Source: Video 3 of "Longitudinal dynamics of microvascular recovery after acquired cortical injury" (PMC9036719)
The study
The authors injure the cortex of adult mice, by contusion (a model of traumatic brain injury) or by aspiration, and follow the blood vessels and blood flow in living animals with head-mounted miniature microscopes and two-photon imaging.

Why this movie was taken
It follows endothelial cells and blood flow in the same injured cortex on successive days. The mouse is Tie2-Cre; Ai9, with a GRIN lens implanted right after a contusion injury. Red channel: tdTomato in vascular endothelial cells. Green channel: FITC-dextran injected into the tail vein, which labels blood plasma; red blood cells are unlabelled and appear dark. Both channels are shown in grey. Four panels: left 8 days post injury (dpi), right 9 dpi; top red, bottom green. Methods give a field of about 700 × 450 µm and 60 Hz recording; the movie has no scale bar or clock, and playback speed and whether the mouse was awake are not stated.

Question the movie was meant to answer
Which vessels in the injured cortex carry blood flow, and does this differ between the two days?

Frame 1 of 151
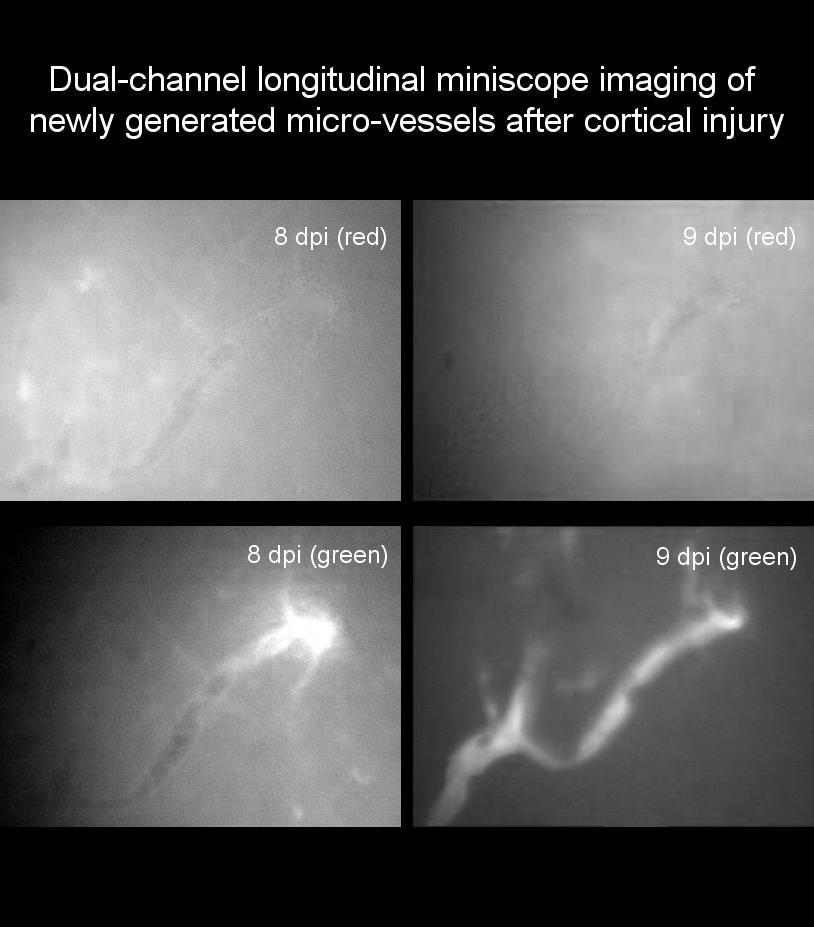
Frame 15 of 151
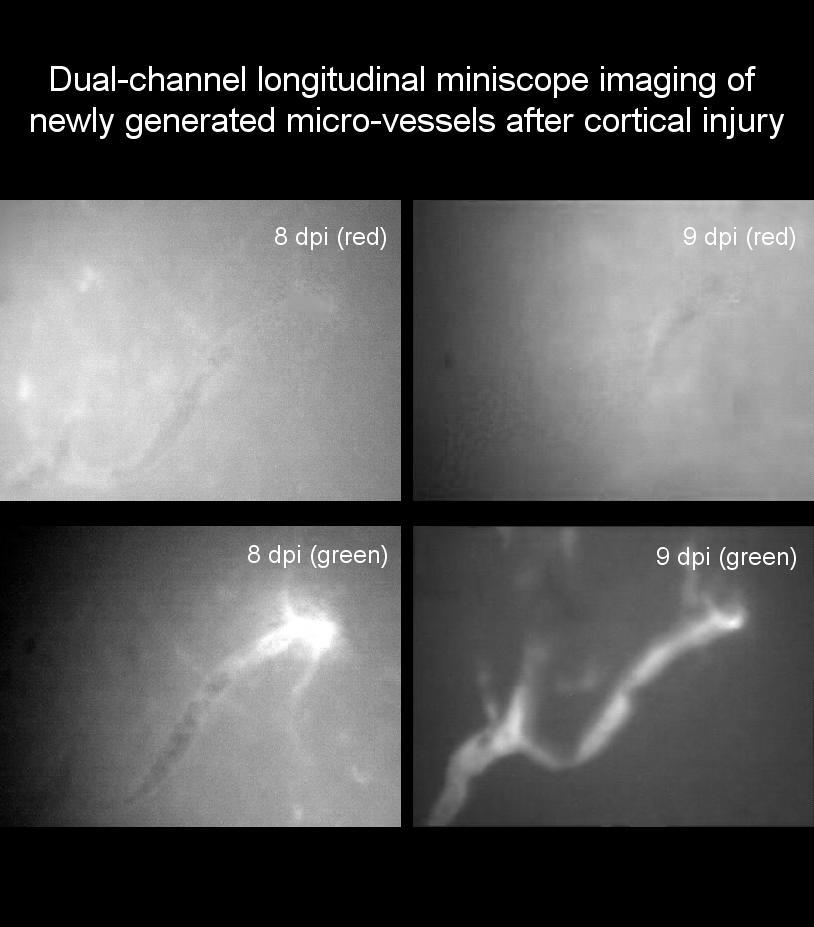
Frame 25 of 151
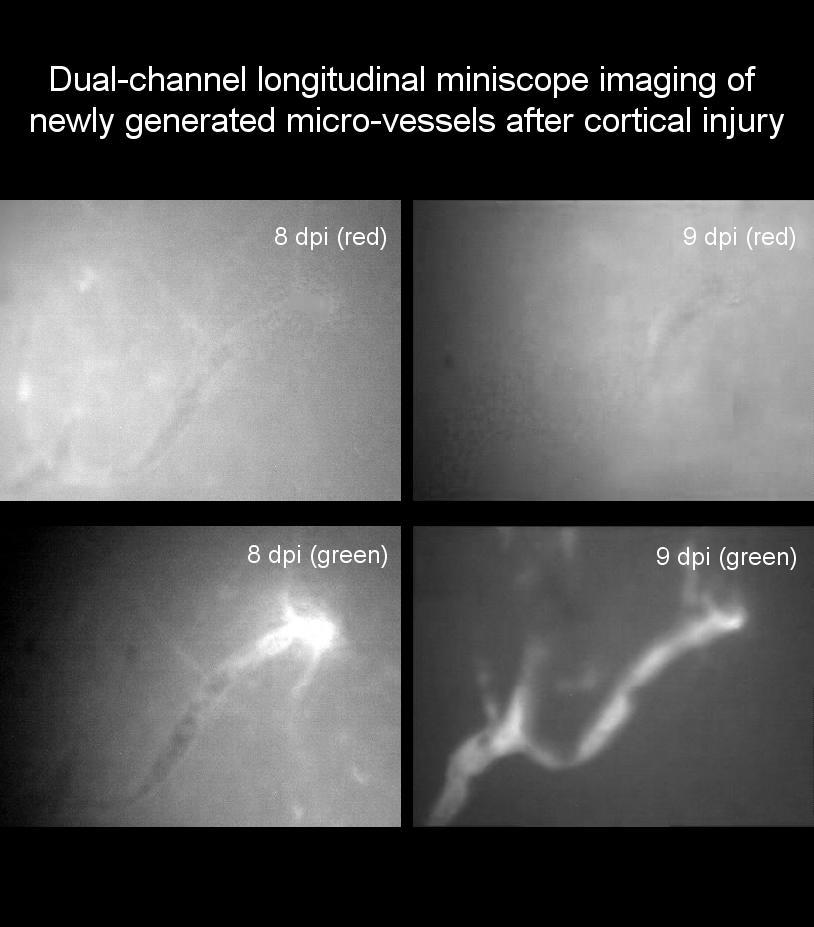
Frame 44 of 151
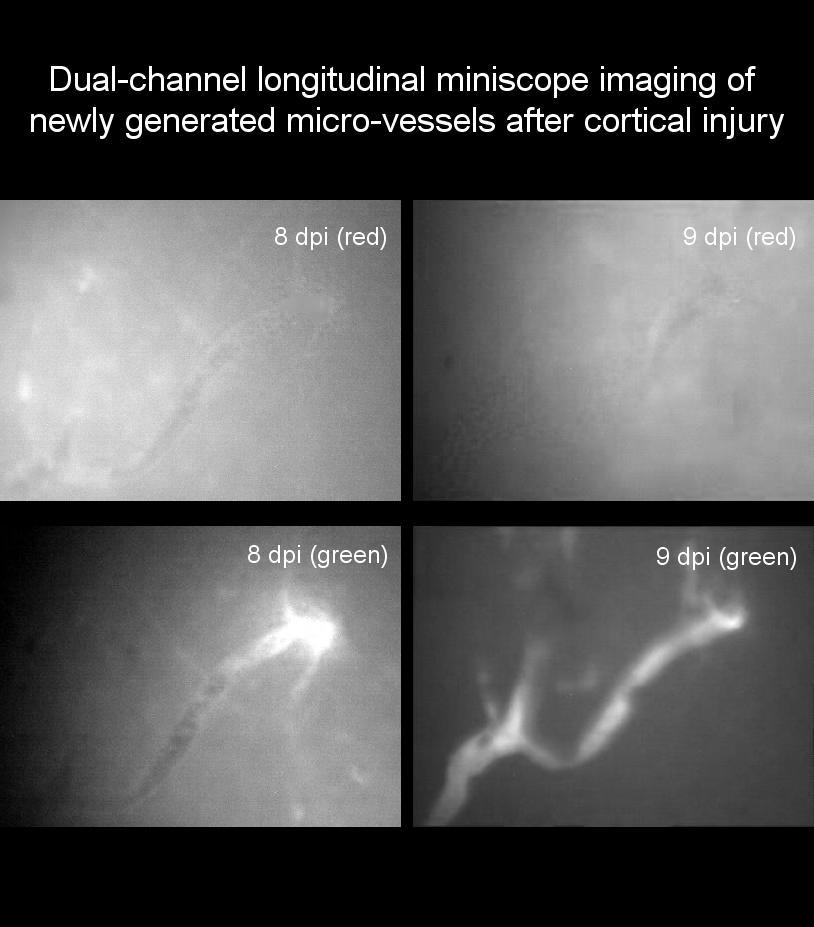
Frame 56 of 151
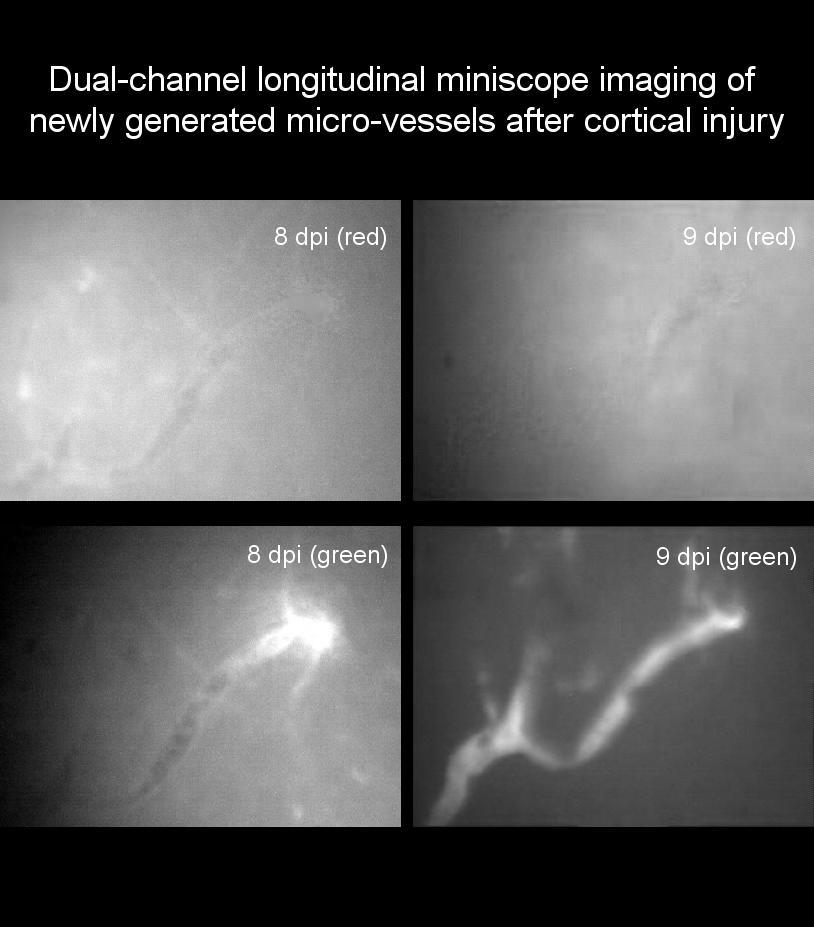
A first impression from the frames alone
Blood held in place on one day travels through a probable pre-existing path the next day. Seen: the same dark bands keep their order at 8 dpi and rock by a few micrometres without net advance. At 9 dpi, streaks cross the whole route. The 8 dpi tdTomato channel already shows a faint dark silhouette of the bend and neighbour. Inference: the change is more likely the start or return of perfusion in an existing lumen than formation of a new link. The title calls the vessels newly generated, and the movie does not test that. Counting vessels by dextran filling alone could then mistake reperfusion for growth.

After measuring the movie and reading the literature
New brain vessel holds trapped blood, then flows
In one injured mouse cortex, a regrowing vessel held blood that only rocked back and forth on day 8, and on day 9 blood streamed through it towards the end it had apparently grown from.

Three limits come first. The bend was not shown to be open on day 8, blood motion in the bend and neighbour was below detection that day, and automatic matching of the two days did no better than flipped controls. Everything below concerns one vessel in one mouse.

When injured tissue regrows vessels, a sprout must become hollow, join another vessel and then carry blood. This movie catches one vessel close to that last step. On day 8 the main vessel is filled with dye near its upper-right end. Beyond that, dark red-cell bands keep their order in all 151 frames and rock by about 1.5 um (sd), with no net drift in any of nine segments. A sharp rhythm stands above noise in all nine. I infer heartbeat. Tissue beside the vessel does not share the motion. The rocking is generally weaker further along, with two exceptions: a small value at the dye front and a noisy last segment. A flow test that detects the day 9 signal added at a tenth of its strength finds nothing above background. On day 9 streaks run through three of three segments, from the lower-left neighbour to the upper-right end. The first reader's observation holds.

The interpretation holds only in part. A dark lumen in the main vessel and neighbour did precede flow. But Fig. 7 speaks against a path older than the injury: the vessel ends at a tip on days 5 and 6, reaches further on day 7, and fills with dark content meanwhile. By eye, the day 8 neighbour trunk lies about where the day 7 tip was. A surviving vessel returning to view remains possible, because the label does not date cells. A stop-start stall also remains possible, since the clip is short and such stalls are known in capillaries.

The paper already states that only portions were perfused on day 8 and that the same and adjacent vessels were perfused on day 9. What I did not find there is how the blood moved. Its legend calls the day 8 vessel functionally perfused, yet the measurable part of its column goes nowhere in this clip. Day 9 flow back towards the apparent origin agrees with wound studies in which the distal or downstream stump sprouts, but vessel identity was not tested.

Blood-filled blind sprouts are a known kind of structure. The lesson is modest: dextran in a vessel does not prove through-flow. Neither of the other two movies repeats the rocking column. Longer recordings over days 6 to 9, with the bend resolved, would settle it.

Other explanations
1. A surviving vessel blocked by a clot or white cell and then reperfused (about 20%). For: lumen and blood already there; the label does not date cells; early panels could miss a collapsed or out-of-focus vessel. Against: apparent tip advance in Fig. 7C-E.
2. Intermittent stall at 8 dpi with flow minutes earlier or later (about 12%). For: 151 frames shown of recordings that Methods give as 2 min; such stop-start stalls are known. Against: strong dye filling is confined to the proximal part, and the bend and neighbour are not bright with plasma.
3. Artefact: tissue motion, repeated frames, static wall shading, or flow too fast to see (about 3%). Against: tissue control, continuous frame differences, injected-flow recovery.
The day 9 direction could be aliased, but slow distal streaks and 1-3 frame lags agree in sign.

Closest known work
PMC9036719 (source; passages and Figs 7-9 opened): nearest. Same vessel and same non-perfused to perfused step. Left as new: the red-cell column pulses without net flow, and the later flow direction.
PMC6461656 (passages opened): mouse ear wound; sprouts from the distal stump of cut arteries, perfused across the wound at days 6-8, about one third of sprouts not perfused, retrograde flow in the distal stump. Nearest in adult mouse outside the source. Differs: skin; no oscillating column in the passages read.
PMC9098626 (passages opened): zebrafish wounds; downstream cut vessels elongate with tracer only at the base, upstream ends fill and expand. Differs: fish, no pulsation in the passages read.
PMC6045577 (passages opened): mouse cornea; sprouts without pericytes often contain dextran. Differs: no flow measure in such sprouts in the passages read.
PMC12304211 (passages opened): blood-driven pressure in blind-ended sprouts shapes the lumen. Differs: no pulsation measured in the passages read.
PMC13681361 (review, passages opened): transient, intermittent and persistent stalls in existing capillaries after brain injury. Supports rival 2; concerns capillaries, not sprouts.

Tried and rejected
Blind registration of the 8 dpi red silhouette to the 9 dpi green path did not beat flipped controls. One combined script returned nothing and was rerun in smaller form. Pulsation in the bend and neighbour at 8 dpi: at background level, where contrast is too low to decide. Absolute heart rate and speed not claimed. Repeat in the other two movies: none. Nine literature searches found no direct match, which is not proof of absence.

